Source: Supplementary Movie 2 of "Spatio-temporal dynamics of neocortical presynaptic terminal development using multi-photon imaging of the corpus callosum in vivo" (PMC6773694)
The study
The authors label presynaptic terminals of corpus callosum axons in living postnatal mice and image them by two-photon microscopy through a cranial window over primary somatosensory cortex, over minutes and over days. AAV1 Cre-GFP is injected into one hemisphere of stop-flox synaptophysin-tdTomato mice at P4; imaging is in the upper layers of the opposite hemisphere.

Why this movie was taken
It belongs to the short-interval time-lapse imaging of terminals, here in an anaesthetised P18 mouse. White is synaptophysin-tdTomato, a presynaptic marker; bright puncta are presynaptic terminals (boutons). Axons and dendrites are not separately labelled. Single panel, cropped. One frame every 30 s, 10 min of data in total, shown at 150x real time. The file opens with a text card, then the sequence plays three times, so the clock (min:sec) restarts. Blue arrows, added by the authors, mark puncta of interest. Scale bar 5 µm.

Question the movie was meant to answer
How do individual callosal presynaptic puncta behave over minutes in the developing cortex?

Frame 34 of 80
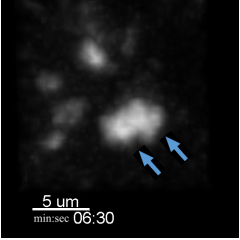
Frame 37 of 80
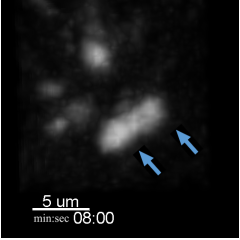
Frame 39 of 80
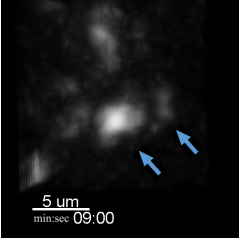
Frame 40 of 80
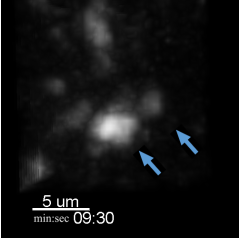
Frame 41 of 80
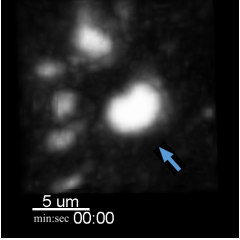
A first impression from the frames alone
The pool separates abruptly and unequally, with possible vesicle transfer toward one site first. Seen: the rod at 08:00 becomes a rounded main body with a thin, dim extension at 08:30. A gap opens at 09:00, and at 09:30 faint signal lies between a main pool and a punctum holding about a fifth of the pair's signal. From 08:00 to 08:30 my notes put the fall in total pair signal at only about 4% while the main side gains. From 08:30 to 09:00 the far side loses more without the main side gaining. Inference: the first step fits vesicles drawn from the bridge into one preferred site, which is uneven partitioning rather than equal division. The second step needs dispersal or loss of focus. A depth shift separating two adjoining boutons is an equally good or better explanation, because other boutons change in the same frames and the gap spans only two time points.

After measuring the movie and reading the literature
Unequal bouton split, but no proven vesicle transfer
In one filmed event, a large bright presynaptic spot seems to come apart into a big and a small spot within about a minute, as the authors' own caption says, but the whole scene shifts in the same frames, and the apparent first gain by the big spot vanishes when that spot is followed instead of a fixed line.

Callosal boutons in young cortex are said to divide, and this movie is the authors' example. I asked whether its end shows vesicles being drawn first into one daughter. This is one event, and its raw z-stack, which would decide the matter, is not available.

The visible sequence is real. A rod at 08:00 becomes a round main body with a dim extension at 08:30, a gap at 09:00, then a large and a small punctum at 09:30. The valley deepens to about a third of the far peak at 09:00 and partly refills; the small punctum holds about 12-19% of the signal. Saturation and duplicated frames do not explain it.

The claimed order of transfer fails. The near side seems to gain at 08:30 only if the pair is cut at a fixed line, because the main body moved away from that line. Apertures that follow it change by -2 to +2%, and its profile peak is unchanged. The core brightens in the next step. The 4% fall in total is within ordinary noise, becomes 18% at a high threshold, and is followed by a 10.6% rise. This is not a vesicle budget.

The scene also changes. Correlation among the other boutons, at least 0.88 before, drops to 0.82 and 0.62. The upper bouton dims and moves about 0.9 µm, and a striped object enters at the border. At 09:00 two of three neighbours lose 50-71% and partly recover at 09:30. I infer movement with a depth or tilt component.

One measurement goes against movement alone. At 08:30 the far side loses 54% while three neighbours change by -8, +19 and -7%. The earlier two-lobed shape is also shallow and intermittent, so two separate boutons from the start are not shown. In Movie 3 an unequal separation occurs while a reference cluster is steady. I therefore keep real division at about 32%, against 60% for a changed view.

The source caption already says 'one large punctum dividing into two puncta of unequal sizes'; its depth views are of what looks like a different event. Splitting of developing cortical boutons (PMC3512030) and vesicle sharing (PMC2908741) are in print.

Conclusion: the unequal outcome belongs to the authors. Transfer toward one site first is not supported, and no movie here can test it. The raw stack at 08:00-09:30 would separate movement from division.

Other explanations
1. Real unequal division of one bouton, as the authors say (about 32%). For: far loss of 54% against -8, +19, -7% in three neighbours in the first step; a neck forms over minutes; in Movie 3 an unequal separation occurs while a reference cluster holds steady (r 0.93, signal 60k to 59k); YZ views verify a different division (Fig. S5A). Against: scene change in the same frames; gap at 2 time points; no depth view.
2. Vesicles drawn from the bridge into the near site first at 08:30 (about 3%). Needs conserved total and a near-side gain in that step. Both came out against it: the gain is -2 to +2% when the lobe is followed, and total fall depends on threshold. In a projected display overlapping sources do not add.
3. Transfer at 08:30-09:00 instead (about 5%, inside rival 1's family). For: core gain 10-19%. Against: coincides with the largest scene jump, and total falls 14.5%.
4. Bleaching: pair falls about 45% and upper bouton about 75% over 9.5 min, Movie 3 total about 75%. Contributes, cannot make a two-frame gap.
5. Saturation or duplicate frames: excluded for frames 36-40.

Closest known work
PMC6773694 (source, opened): same event, called unequal division; no transfer claim.
PMC3512030 (opened), nearest independent paper: two-photon syn-GFP in developing cortical basket axons; new boutons 'split from a larger bouton', puncta split into mobile packets. Same: splitting of developing cortical boutons. Differs: GABAergic, slice culture, axon filled.
PMC2908741 (opened): photoswitched synaptophysin packets pass between boutons, about 4% of pool per min. Differs: hippocampal culture and slice, transfer proven.
PMC4049477 (opened): fluctuating synaptophysin recruitment at nascent cortical sites; passages read do not concern splitting.
PMC3362565 (abstract only): single vesicles exchange between boutons.
Left as new: only the order of transfer during one division in vivo, which is not supported here.

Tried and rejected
Fixed line against lobe-following apertures: the fixed line creates the 08:30 gain. Watershed failed on the unseparated rod (far fraction 0 to 1) and is used only for frames 39-40. An automatic valley metric along the principal axis gave meaningless negative values in many frames and is discarded. Rigid in-plane shift of neighbours reaches only 0.85 and 0.88, and does not match the pair's shift. Movie 3: its right-hand cluster region drops to r 0.21-0.28 at frames 37-39 while the left cluster stays at about 0.82, so one region can jump there without the other. Movie 1's display is unsuitable for photometry. Searches for unequal partition found no closer paper.

